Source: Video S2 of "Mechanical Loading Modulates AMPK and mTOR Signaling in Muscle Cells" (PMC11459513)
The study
The authors stretch cultured rat L6 myoblasts on flexible-bottomed membranes with a vacuum-driven FlexCell system (static loading, a passive strain) and examine signalling, protein content and energy metabolism.

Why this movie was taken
To follow live cells after one bout of loading. Cells received 1 h of static loading (10% according to the text) in the presence of 20 nM TMRM, a red dye used to report mitochondrial membrane potential. The membrane was then cut out, moved to a 6-well plate and imaged in an Incucyte S3 every 1 h for 6 h. One panel, red on black; no unloaded control is shown. The printed clock runs from 0 h to 6 h, apparently counted from the start of imaging after loading. Scale bar 100 µm.

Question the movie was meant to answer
Do the TMRM signal and the appearance of the cells change over the hours after loading, and if so how?

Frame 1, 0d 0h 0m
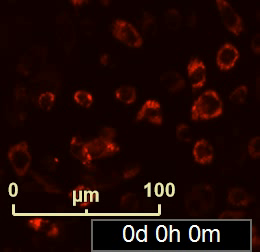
L6 myoblasts are proliferating muscle precursors, normally flat and spindle-shaped, that grip the membrane through integrin adhesions linked to actin, so stretching the substrate strains the cytoskeleton and the organelles tied to it. Their mitochondria pump protons outward, and the resulting voltage, negative inside, drives ATP synthesis. TMRM is a cation that accumulates according to that voltage; at 20 nM it usually stays below self-quenching, so a brighter signal generally means more polarised mitochondria. Plasma membrane potential, mitochondrial mass, dye supply and focus also affect it. The movie asks whether this charge and the cells' form hold or shift after the load is released.

At the start, many cells are contracted yet hold mitochondrial potential: TMRM forms grainy rings and crescents, about 10-20 µm across, around a dark centre that is most likely the nucleus. The phase-contrast video of the same field shows that most of these cells really are compact, several with retraction fibres, leaving about 15% of the membrane bare; loading, cutting out the membrane or handling could each cause this. Phase also reveals flat and rounded cells with almost no TMRM, so the bright cells are only part of the population. One cluster mixes bright clumps with diffuse signal, where rounded cells overlap flatter ones. Without an unloaded control or a pre-load frame, none of this can yet be attributed to stretch.

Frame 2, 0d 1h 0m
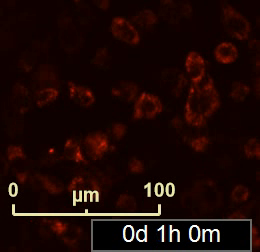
Over this first hour the myoblasts re-spread while most keep their mitochondria charged. The phase-contrast video of the same field shows contracted cells flattening and bare membrane falling from about 15% to 11%. TMRM still marks grainy perinuclear networks, so the potential has not collapsed, although peaks in several bright cells drop by about 40%. In the central cell, whose open crescent closes into a ring, the peak falls about 40% but the summed signal only about 10%, as expected if the same mitochondria lie in thinner, wider cytoplasm. The largest ring-shaped cell lengthens, and its mitochondria loosen into a patchier mesh; phase shows several elongated cells meeting there.

Below the large cell, a ring gives way to a small, blurred clump. Phase shows that cell flat and elongated, with the clump at one end of its nucleus, so its mitochondria have shifted rather than the cell rounding. The mixed cluster resolves into a round, diffuse body beside brighter mitochondria; phase shows two round cells above spread ones, so overlap explains the mixture.

Spreading explains much of the peak loss, but mild depolarisation, dye loss after transfer, bleaching and focus can all add to it; stretch cannot be singled out.

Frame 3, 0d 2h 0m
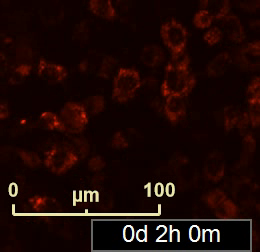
The myoblasts keep their mitochondria charged and go on re-spreading, and one of them has very probably divided. The whole population shifts together by about 20 µm as the membrane moves, so this is not migration. Where a compact, round TMRM ring about 16 µm wide sat beside the large cell's upper neighbour, two small round bodies of about 12 µm now lie side by side. The phase-contrast video of the same field shows one sphere replaced by two touching spheres, which fits one mitotic cell splitting its volume and its polarised mitochondria between two daughters, although hourly sampling misses the cleavage itself.

The central ring cell lengthens, and the large cell's upper neighbour widens, with their mitochondria spread into looser perinuclear meshes. The clump below the large cell becomes a ring again, so its mitochondria have redistributed around the nucleus. Another ring, at the opposite side, shrinks to a clump. Next to the upper neighbour, a different cell, flat in phase an hour ago, has rounded into a sphere and shows only a faint TMRM ring, so rounding does not by itself make a cell bright.

TMRM falls only slightly further overall, with gains in some cells, which argues against rapid progressive depolarisation so far. The diffuse round cell in the cluster has bright mitochondria mainly along one edge, perhaps belonging to a flat cell partly under it.

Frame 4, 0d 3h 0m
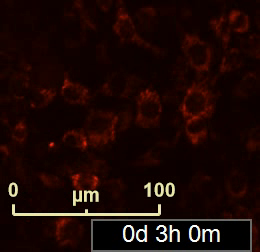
The myoblasts keep flattening while their mitochondria hold charge; in the phase-contrast video of the same field only about 4% of the tracked membrane is still bare. The cell at the upper edge now shows a tapering, TMRM-positive process roughly 20 µm long, which suggests mitochondria are entering a protrusion along microtubules. A cell on the opposite side has a short spike. In the cluster, an angular TMRM network with a dark centre appears at the place of the diffuse cell. Phase shows the diffuse cell still round, with the new network reaching beyond it, so the network probably belongs to a flat cell spreading beside or beneath it, and the haze to the taller round cell.

Near the scale label, a cell whose TMRM ring was about 24 µm wide contracts to about 20 µm and gathers its mitochondria into two bright masses on opposite sides of a dark centre, as a cell preparing to divide might. A clump nearer the lower edge opens into a perinuclear ring.

The presumed daughters no longer appear as two compact bodies; looser, dimmer networks lie near their expected positions, which would fit spreading after division. In phase, the faint sphere beside the upper neighbour has also given way to two bodies, a second probable division with weak TMRM.

TMRM is modestly dimmer in many cells. Thinner cytoplasm, dye loss, bleaching, focus or mild depolarisation could explain this; the persistent grainy networks argue against collapse.

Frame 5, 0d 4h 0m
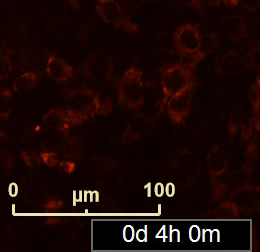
The myoblasts still hold mitochondrial potential, and another has probably divided. The cell partly masked by the scale label an hour ago, with bright mitochondria on two opposite sides of a dark centre, is replaced by two compact TMRM-bright bodies, each about 10-12 µm wide, about 15 µm apart and nearly equal in signal. The phase-contrast video of the same field shows two dark ovals with a border between them, as expected if polarised mitochondria were shared between daughters, though cleavage was not captured and two overlapping cells remain possible.

The touching pair stays together, and a thin TMRM-positive process about 20 µm long now runs from the base of the upper cell past the lower one, probably a protrusion that mitochondria have entered. The process of the cell at the upper edge persists but is shorter and broader, while its neighbour across the field becomes rounder, so shape change is not uniformly toward elongation.

Many spread cells dim slightly while the compact bodies stay bright, which fits a contribution from cell thickness. It cannot be the only factor: in phase, a large sphere near the lower edge has become two spheres during this hour, yet TMRM there is close to background. Low dye uptake, low potential or mitochondria above the focal plane could each hide its signal.

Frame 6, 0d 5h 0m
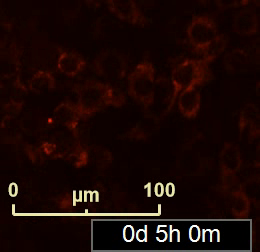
The myoblasts keep their mitochondria charged, and their re-spreading has nearly levelled off: in the phase-contrast video of the same field about 2% of the tracked membrane is bare, as an hour ago. The two compact bodies near the lower edge move apart relative to their neighbours, from about 15 to 23 µm between centres. One loosens into a small granular ring and the other lengthens, as expected of daughters re-adhering and migrating apart. A faint TMRM-positive trail between them leaves another reading open: one cell that contracted and re-spread, with mitochondria on both sides of its nucleus. Division therefore remains only probable. Both bodies lose peak brightness as they loosen while their summed signal changes little, so here the mitochondria spread out rather than lose charge.

In the touching pair, the thin process still arises from the upper cell and reaches about 20 µm. The lower cell's mitochondria form a cleaner perinuclear oval, and a cell across the field closes its angular outline into a ring.

Dimming is uneven: peaks in the central cell and the touching pair fall by only about a tenth, which argues against sudden, population-wide depolarisation. Without an unloaded control, none of this can be assigned to stretch.

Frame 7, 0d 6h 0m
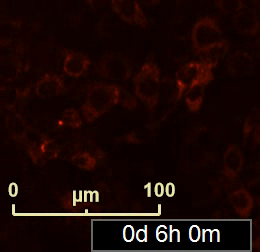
The two cells near the lower edge now look more like daughters of a division, because each holds its own TMRM-positive mitochondria around a separate dark centre, probably its nucleus, and the trail between them has faded. This weakens the single re-spread cell reading, although cleavage was never seen. Their centres are now roughly 25-29 µm apart, so they have not come back together.

Shape change elsewhere includes contraction. The cell above them draws its wide, faint ring into a smaller granular body, and the phase-contrast video of the same field shows it rounding up from a flat form, which could be entry into mitosis or local detachment. A clear perinuclear network beside it belongs to a flat cell next to a round one. In the touching pair, the lower cell shortens toward the upper one, whose mitochondria brighten in a patch beside its nucleus; phase shows both becoming compact and dark-edged, so gathered, thicker cytoplasm probably explains the brightening. Their process is bright only near its base, yet phase shows a dark strand still running on toward a flat cell across the gap, so it has probably thinned or lost mitochondria rather than retracted.

Over six hours the central cell and the upper ring cell lose about half of their summed TMRM and two-thirds of their peak, while a ring cell across the field loses only about 15% of its sum. Grainy networks persist throughout, so these cells keep some mitochondrial potential. Without a control, any effect of loading remains unresolved.

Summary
L6 myoblast mitochondria pump protons outward, and the resulting voltage draws in TMRM, so the signal reports polarised mitochondria, weighted by their amount, cell thickness and focus. At 0 h many cells carry bright, compact perinuclear rings or crescents, and the phase-contrast video of the same field shows most cells contracted, some with retraction fibres. They then re-spread: bare membrane in the tracked area falls from about 15% at 0 h to 7% at 2 h and 2% at 4 h, then levels off, while TMRM rings loosen into wider networks. By 3 h a cell at the upper edge holds mitochondria in a tapering process. Compact TMRM pairs at 2 h and 4 h very probably mark divisions, since phase shows two touching cells at both places, and phase shows further divisions in cells with little TMRM. The second TMRM pair separates by 5 h. At 6 h some cells contract again, including the touching pair and one cell that rounds up. TMRM falls unevenly, to about half its summed value in two clearly tracked cells by 6 h, yet grainy perinuclear networks persist.

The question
The movie answers it partly. Both the signal and the appearance change. Contracted cells re-spread over about four hours. In the first hour the central cell's TMRM peak falls far more than its sum, which spreading explains. From 0 h to 6 h, summed TMRM also drops by about half in the central cell and an upper neighbour, but only about 15% in another ring cell, so spreading alone is not enough. Dye loss after transfer, bleaching, focus and mild depolarisation all remain possible; the collapse expected from strong depolarisation does not occur. The movie cannot show whether loading caused any of this. The companion phase and merged videos show the same loaded field, so they supply no unloaded control, and there is no pre-load frame or depolarising agent. Membrane shifts of about 20 µm and hourly sampling also limit tracking.

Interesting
1. Myoblasts divide within hours of loading: TMRM shows probable pairs at 2 h and 4-6 h, and phase shows a sphere becoming two by 4 h. Loading therefore does not stop mitosis outright; whether it changes its rate is unknown. In other work on L6 cells, 6 h of cyclic stretch raised proliferation at 15% and lowered it at 20% (PMC6032393). Polarised mitochondria seem to reach both daughters in the TMRM pairs. Confidence is high that divisions occur and moderate for the 4 h TMRM pair. A nuclear label imaged every 5-10 min, with unloaded controls, would test this.

2. TMRM-poor cells are not simply dying. A round cell with signal near background divided between 3 h and 4 h, and other rounded cells were bright. Neighbours may differ in potential, dye uptake, mitochondrial mass or height above the focal plane. The difference is certain, its cause is not. A potential-insensitive mitochondrial marker, confocal stacks and FCCP (an uncoupler that collapses the potential) would separate these.

3. A bright speck a few micrometres wide, beside the cluster, shows no ring; its signal rises by about half in the first hour and then stays steady to 6 h while most cells dim. It could be a cell fragment or a dye aggregate. If it is dye-laden material, its steadiness argues against falling illumination as the main cause of dimming. Confidence in its identity is low. Annexin V and FCCP could help identify it.

